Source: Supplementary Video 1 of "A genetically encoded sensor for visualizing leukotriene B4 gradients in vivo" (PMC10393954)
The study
The authors build GEM-LTB4, a green sensor for the lipid chemoattractant LTB4, by inserting circularly permuted EGFP into the human LTB4 receptor BLT1, and test it in cultured cells, with mouse neutrophils and in zebrafish larvae.

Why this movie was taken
It characterises the sensor in living human HEK293A cells by spinning disk confocal microscopy. After a title card come four parts. a: GEM-LTB4 and GEM-LTB4mut (control with the R156A point mutation) given increasing LTB4 doses. b: GEM-LTB4 given 100 nM LTB4, then a BLT1 inhibitor (CP-105,696 or BIIL-260). c: cells with the calcium sensor jRGECO1a plus BLT1-EGFP or GEM-LTB4, given 100 nM LTB4, then 1 µM ionomycin, a calcium ionophore. d: cells with β-arrestin2-mScarlet (red, right) plus GEM-LTB4 (green, top left) or BLT1-GFP (green, bottom left), given LTB4. Additions and a clock are printed in the part d frame seen (10:00, probably min:s); frame interval and scale are not known.

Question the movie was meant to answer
How do sensor brightness, calcium signal and β-arrestin2 location behave under each treatment, and do they differ between sensor, mutant and normal receptor?

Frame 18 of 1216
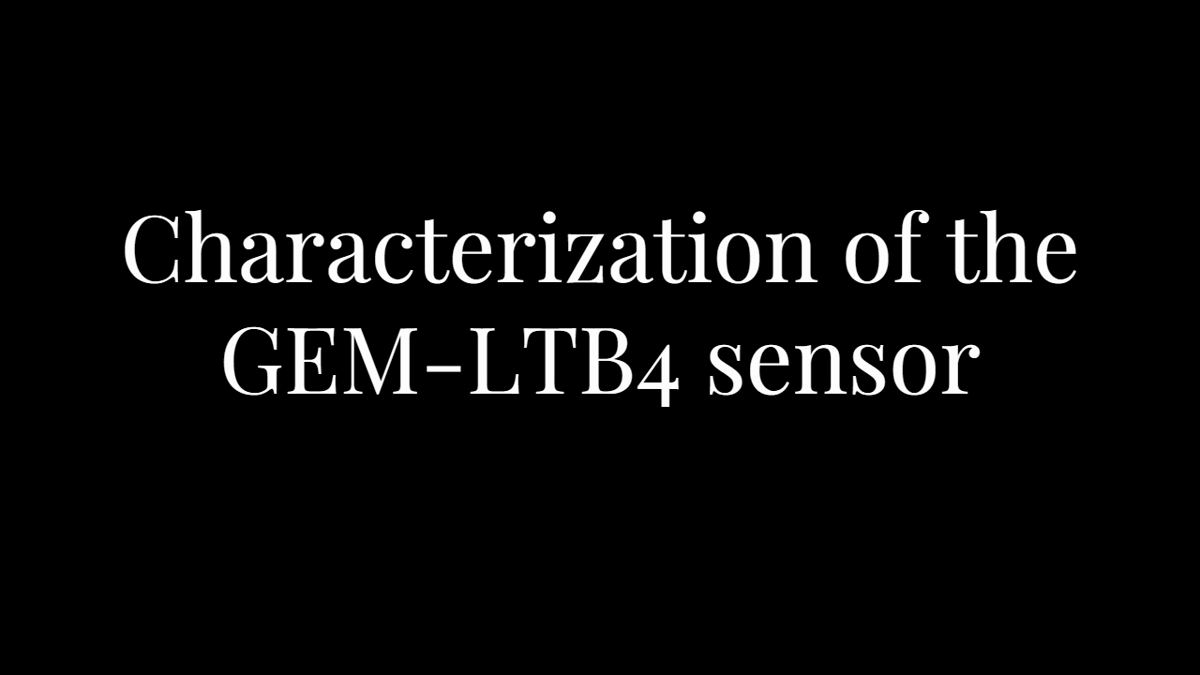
The system is the receptor BLT1, placed in HEK293A cells that serve as a host for it. In neutrophils, BLT1 is a seven-helix G-protein-coupled receptor in the plasma membrane. When it binds the lipid LTB4, its helices shift and it activates G proteins, which drive migration and can release calcium from internal stores. Kinases then phosphorylate many such active receptors, so β-arrestin moves from the cytosol to the membrane, blocks further G-protein coupling and often promotes internalisation.

GEM-LTB4 carries circularly permuted EGFP within BLT1, so the helix movement should change the environment of the chromophore and brighten it. The inserted barrel may also hinder G proteins and arrestin, leaving a sensor that reports ligand without signalling much itself. The movie will probe this: LTB4 doses test sensitivity, R156A probably tests dependence on ligand binding, and BLT1 inhibitors test reversibility. jRGECO1a reports calcium, with ionomycin confirming that the calcium sensor can respond, and β-arrestin2-mScarlet reports recruitment compared with normal BLT1.

No cells are visible yet, only the title card naming the sensor, so resting brightness, membrane targeting and arrestin distribution remain unknown until the first recordings.

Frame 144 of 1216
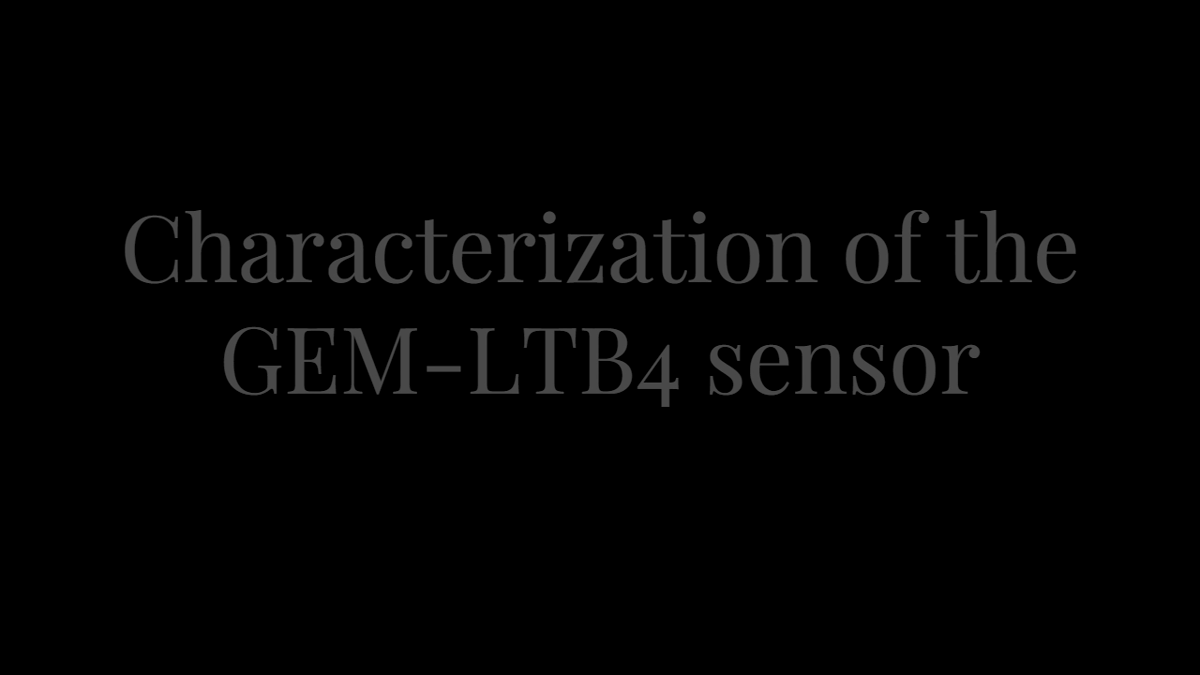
The HEK293A cells have still not appeared: the title card is only fading out, so this interval says nothing about receptor, calcium or arrestin behaviour, and the earlier expectations stand untested.

The first recording should be the dose series, and its starting state will matter. Before any LTB4, a sensor that has folded and trafficked well should outline the cells at the plasma membrane, with some signal probably held in the ER and Golgi, as is common for overexpressed receptors. Ligand binding alone should then brighten molecules already at the surface within seconds to minutes, too fast for new synthesis to explain. GEM-LTB4mut is informative only if it reaches the membrane too; otherwise a flat response could reflect poor trafficking instead of lost ligand sensitivity.

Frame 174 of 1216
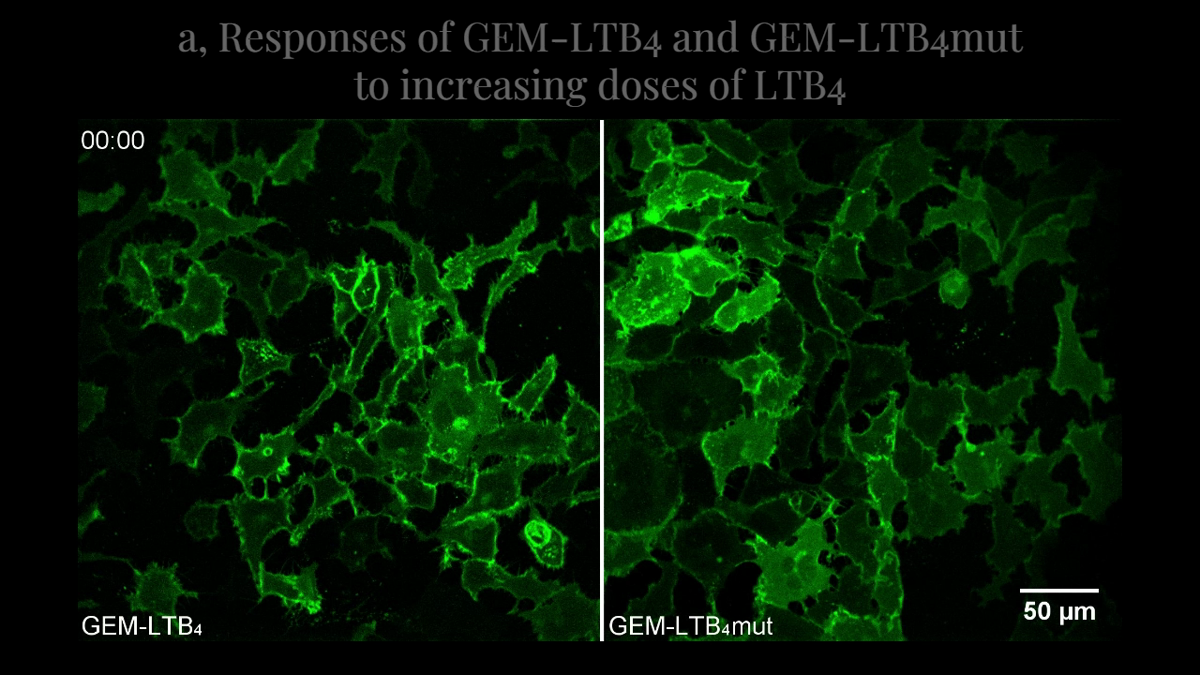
Both receptors fold, fluoresce and reach the surface of the living HEK293A cells before any LTB4 addition is marked (clock 00:00). GEM-LTB4 and GEM-LTB4mut each trace the cell borders, cell contacts and fine surface protrusions, so R156A does not block export to the plasma membrane. That eases the earlier worry: if the mutant stays flat, poor trafficking is an unlikely explanation.

The unbound sensor is dim but not dark, probably because its chromophore stays partly exposed to solvent or protonated until the helices move. Some cells also hold bright spots or a compact patch inside, probably Golgi and endosomal receptor. The fainter signal across the flat cell bodies may be membrane lying near the focal plane, or ER.

Neighbouring cells differ greatly in brightness, and a few mutant cells are the brightest of all. With no ligand marked, this most likely reflects expression level, so each cell's response must be judged against its own baseline.

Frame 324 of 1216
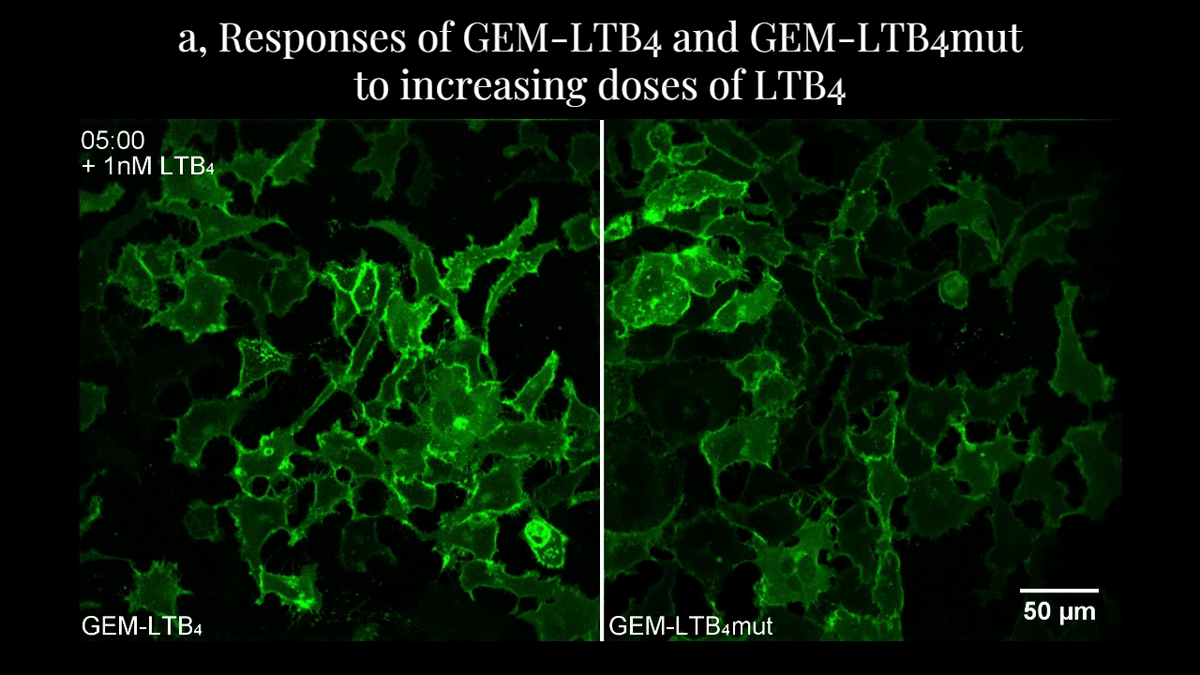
GEM-LTB4 gives no clear answer to the lowest dose. Sensor cells brighten slowly along borders and flat bodies, but almost all of this comes before any ligand: the border signal gains about 15% between 00:00 and 02:50, then only 1–3% after 1 nM LTB4 is first marked at 03:00. A rise without ligand cannot report binding. Focus drift, warming or slow recovery of the permuted chromophore are possible causes, and nothing here separates them. At 1 nM, too few receptors may be occupied at any moment to lift the signal visibly.

GEM-LTB4mut instead dims steadily, losing nearly a quarter of its border signal by 05:00, and this also starts before LTB4. Photobleaching is the likeliest cause, though focus drift could contribute. If the sensor bleaches similarly, a small true gain at 1 nM could be hidden beneath a level signal, so weak binding is not excluded.

Sensor signal stays on the plasma membrane with no obvious new internal spots, so the receptors are not being visibly redistributed. The cells keep their general shapes, with only small edge movements.

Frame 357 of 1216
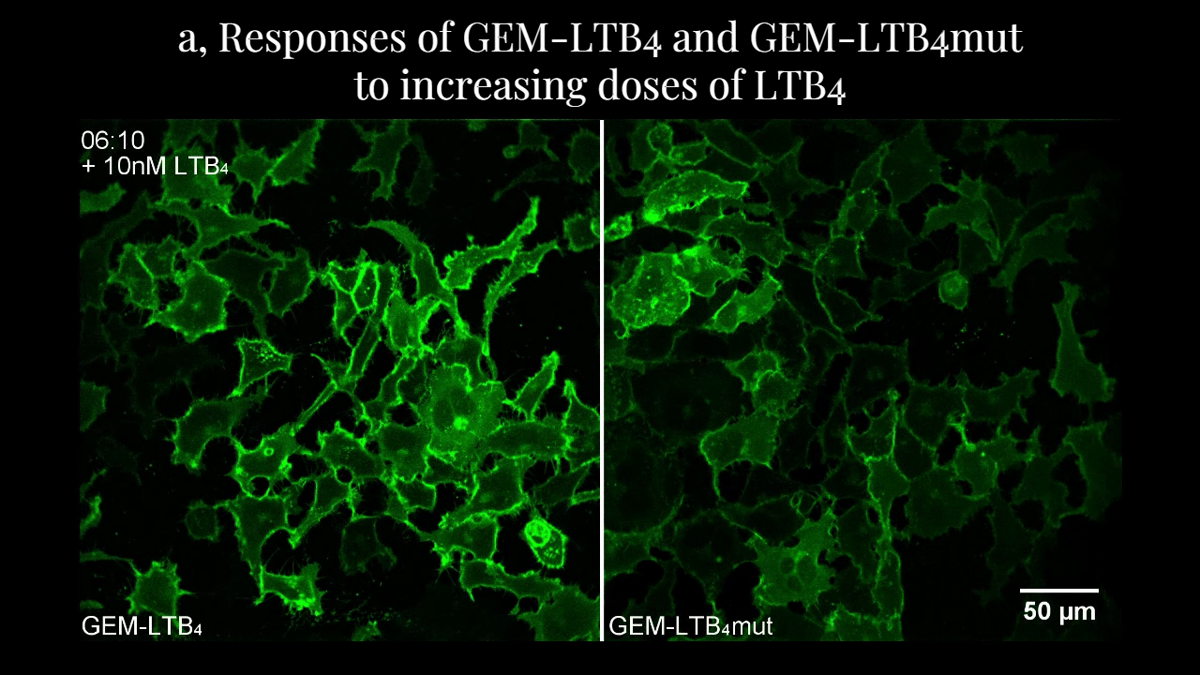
GEM-LTB4 now gives its first clear response: surface receptors bind more LTB4 as the dose rises to 10 nM. Sensor cells hold nearly steady from 05:00 to 05:50 under 1 nM, then brighten along borders, contacts and fine protrusions. The rise is already visible at 06:00, where 10 nM is first marked, is steepest by 06:10 and adds nearly 30% by 06:20. Dim and bright cells gain together, as expected if ligand reaches the whole field.

A rise within about half a minute, with outlines in place, fits helix movement altering the chromophore of receptors already at the surface. New synthesis or export would be too slow. The sharp step also shows that 1 nM had left many receptors unoccupied. Native BLT1 binds LTB4 at around nanomolar levels, so the sensor probably binds somewhat more weakly, perhaps because the inserted barrel hinders G-protein coupling, which normally stabilises agonist binding.

GEM-LTB4mut shows no matching rise at its surface, which argues against a general illumination or addition artefact.

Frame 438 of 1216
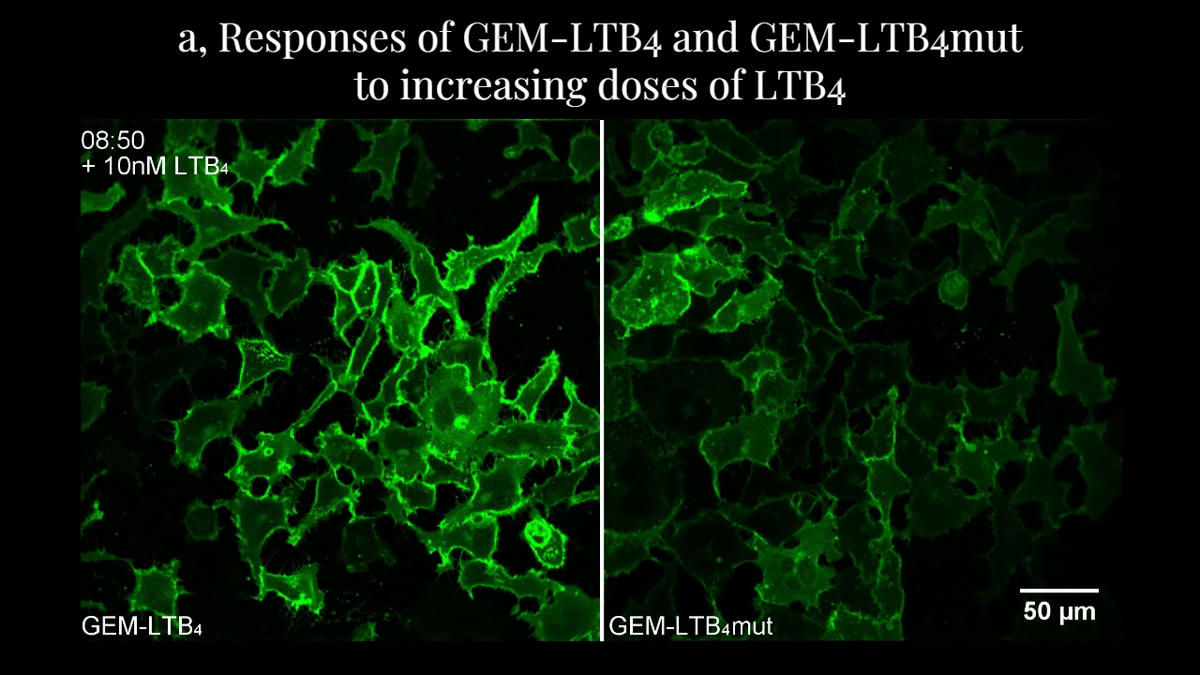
GEM-LTB4 has probably come close to binding equilibrium at 10 nM: after the quick rise, cell borders, contacts and fine protrusions stay bright from 06:10 to 08:50, with at most a small further gain. Individual receptors probably keep binding and releasing LTB4 while the occupied fraction stays nearly constant. The plateau alone does not show saturation; a further rise at the next dose would reveal receptors still unoccupied. Slow bleaching could also hide some continued binding.

The sensor stays at the surface, and the internal spots were mostly there already, so nearly three minutes of occupancy has caused no obvious internalisation. That would fit weak coupling to kinases and arrestin, but the interval is short and normal BLT1 is not shown here, so part d is the proper test.

GEM-LTB4mut remains on the membrane and continues to dim slightly, so R156A still shows no response to 10 nM. The sensor's sustained signal therefore depends on ligand recognition or the conformational change that follows it.

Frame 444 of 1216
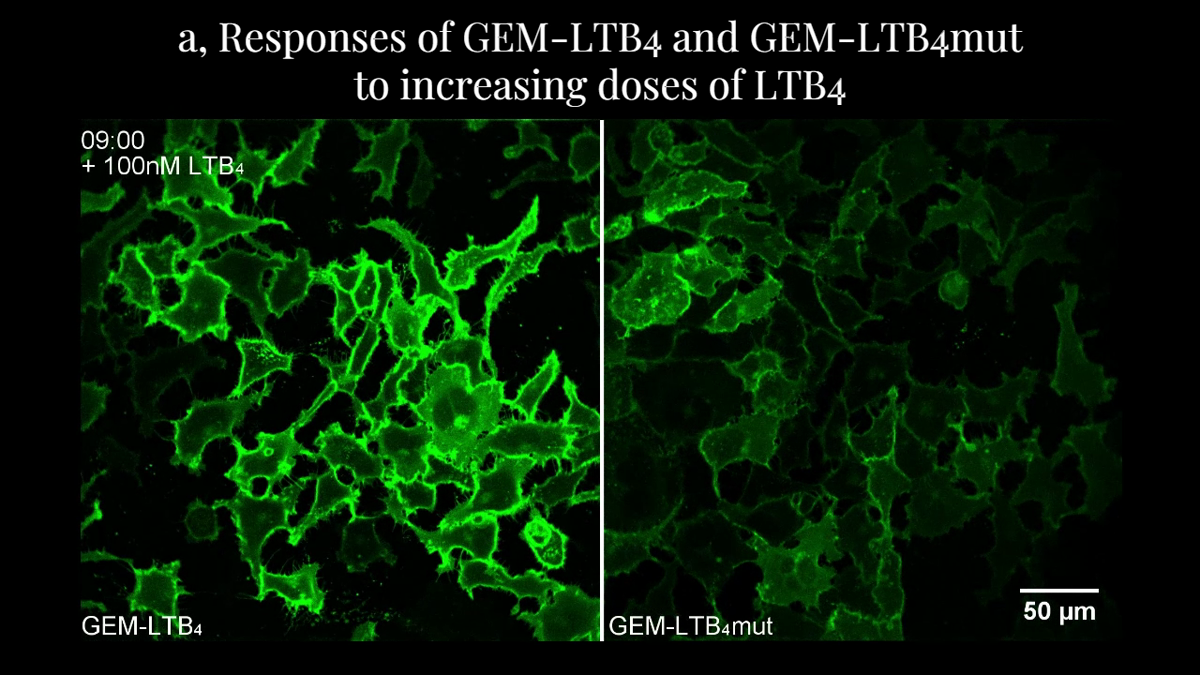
Raising LTB4 to 100 nM fills surface receptors that 10 nM had left empty. GEM-LTB4 brightens again between 08:50 and 09:00, when the new dose is first marked, along borders, contacts, protrusions and the flat membrane of bright and dim cells alike. The 10 nM plateau was therefore not saturation. A tenfold higher dose makes ligand encounters more frequent, so occupancy can rise within seconds. The strongest borders are near the display maximum, so their true gain may be hidden, and whether 100 nM saturates the sensor is still open.

The compact patch near the nucleus of the large central cell does not brighten with the surface and even looks less distinct. Receptors there probably have not yet met ligand, or are not in a responsive state, though a slight focus shift on addition could contribute.

GEM-LTB4mut stays dim on its membrane, so R156A shows no response even at this first moment of 100 nM.

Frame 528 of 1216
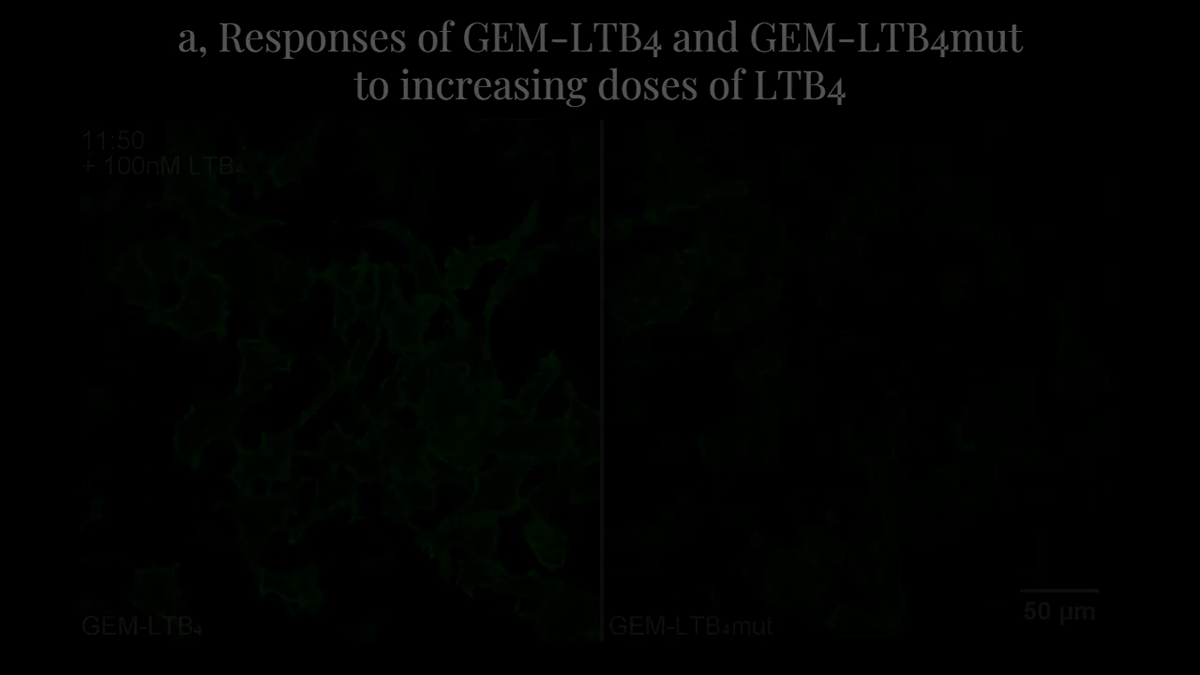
GEM-LTB4 reaches a plateau at its cell borders under 100 nM, while the flat membrane goes on brightening. After the quick rise, borders and contacts hold from 09:00 to 10:50, losing only about 4%, less than the mutant loses at its own borders. Over the same time the signal across flat cell bodies grows by roughly a quarter. LTB4 may reach the membrane facing the glass more slowly than exposed edges, but a small focus shift toward flat membrane would look similar. Whether receptors are saturated stays open, because no higher dose follows in the part shown and the brightest borders are clipped by the display. The later darkening is an edited fade that also dims the labels, so it is not ligand release or receptor loss.

The sensor remains at the surface through about two minutes of high occupancy, without obvious internalisation.

GEM-LTB4mut keeps its membrane outline and shows no visible response at any dose. R156 lines the pocket and links to LTB4 through water molecules, and its alanine mutant almost abolishes receptor signalling (PMC8894450), so the mutant probably fails at ligand binding, though a failure to change shape after binding would look the same here.

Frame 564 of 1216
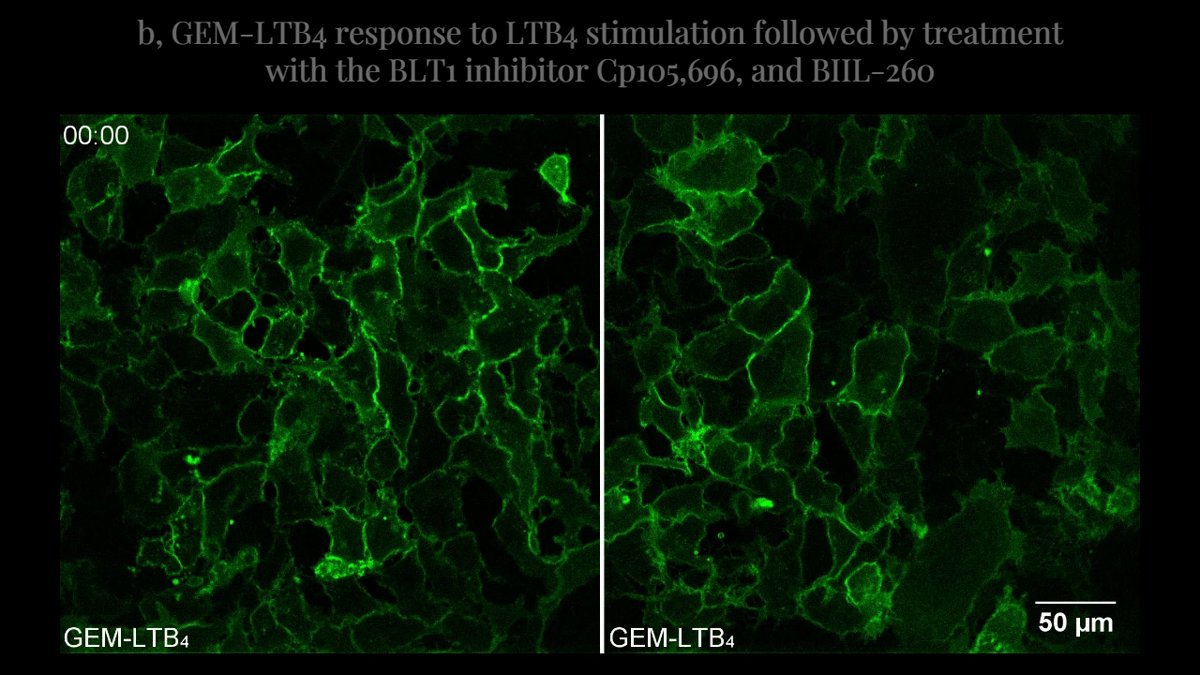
The system is back at rest in a fresh set of HEK293A cells: at clock 00:00, with no addition marked, GEM-LTB4 already outlines borders, contacts and fine protrusions in both fields. Membrane targeting is therefore reproducible. The fields probably serve the two inhibitors, one each. This visible resting signal fits the dim unbound state seen in part a, but brightness cannot be compared between recordings because display settings may differ.

Expression again varies between cells. Some cells hold internal spots, probably receptor in endosomes or the secretory pathway, which ligand or inhibitor may reach late or not at all.

The dose series showed that the sensor turns on; this part asks whether it turns off. Bound LTB4 must leave before an inhibitor can hold the receptor inactive, so dimming speed would partly reflect LTB4 release. In structural work, BIIL-260 stabilises inactive BLT1. A fall with outlines intact would favour reversal over receptor loss.

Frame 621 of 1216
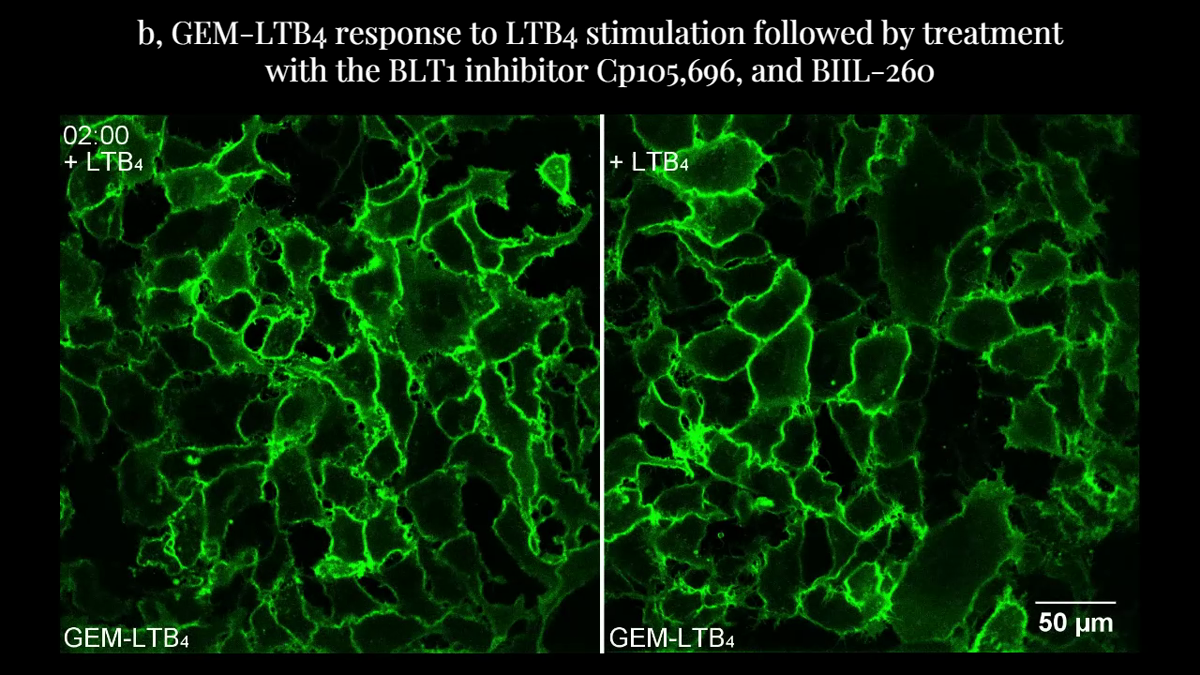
GEM-LTB4 switches on in both fields as 100 nM LTB4 binds receptors already at the cell surface. The resting signal is not perfectly flat: borders creep up by about 15% in one field and 4% in the other before ligand, a slow drift that ligand cannot explain. The response is far larger and sharper. Between 01:50 and 02:00, when LTB4 is first marked, border signal rises by about 70% in one field and 90% in the other, in strong and weak expressers alike, and even a very faint large cell now shows its edge. This single step goes straight to high occupancy, in line with the fast responses in part a.

The gain is strongest at borders, contacts and protrusions, while flat cell bodies brighten by around 30–40%, as expected from membrane above and below the focal plane. Compact internal spots, and a rounded cell with strong signal throughout its interior, change far less, probably because ligand has not reached those receptors or they are not responsive.

No inhibitor is marked yet, so reversibility remains untested.

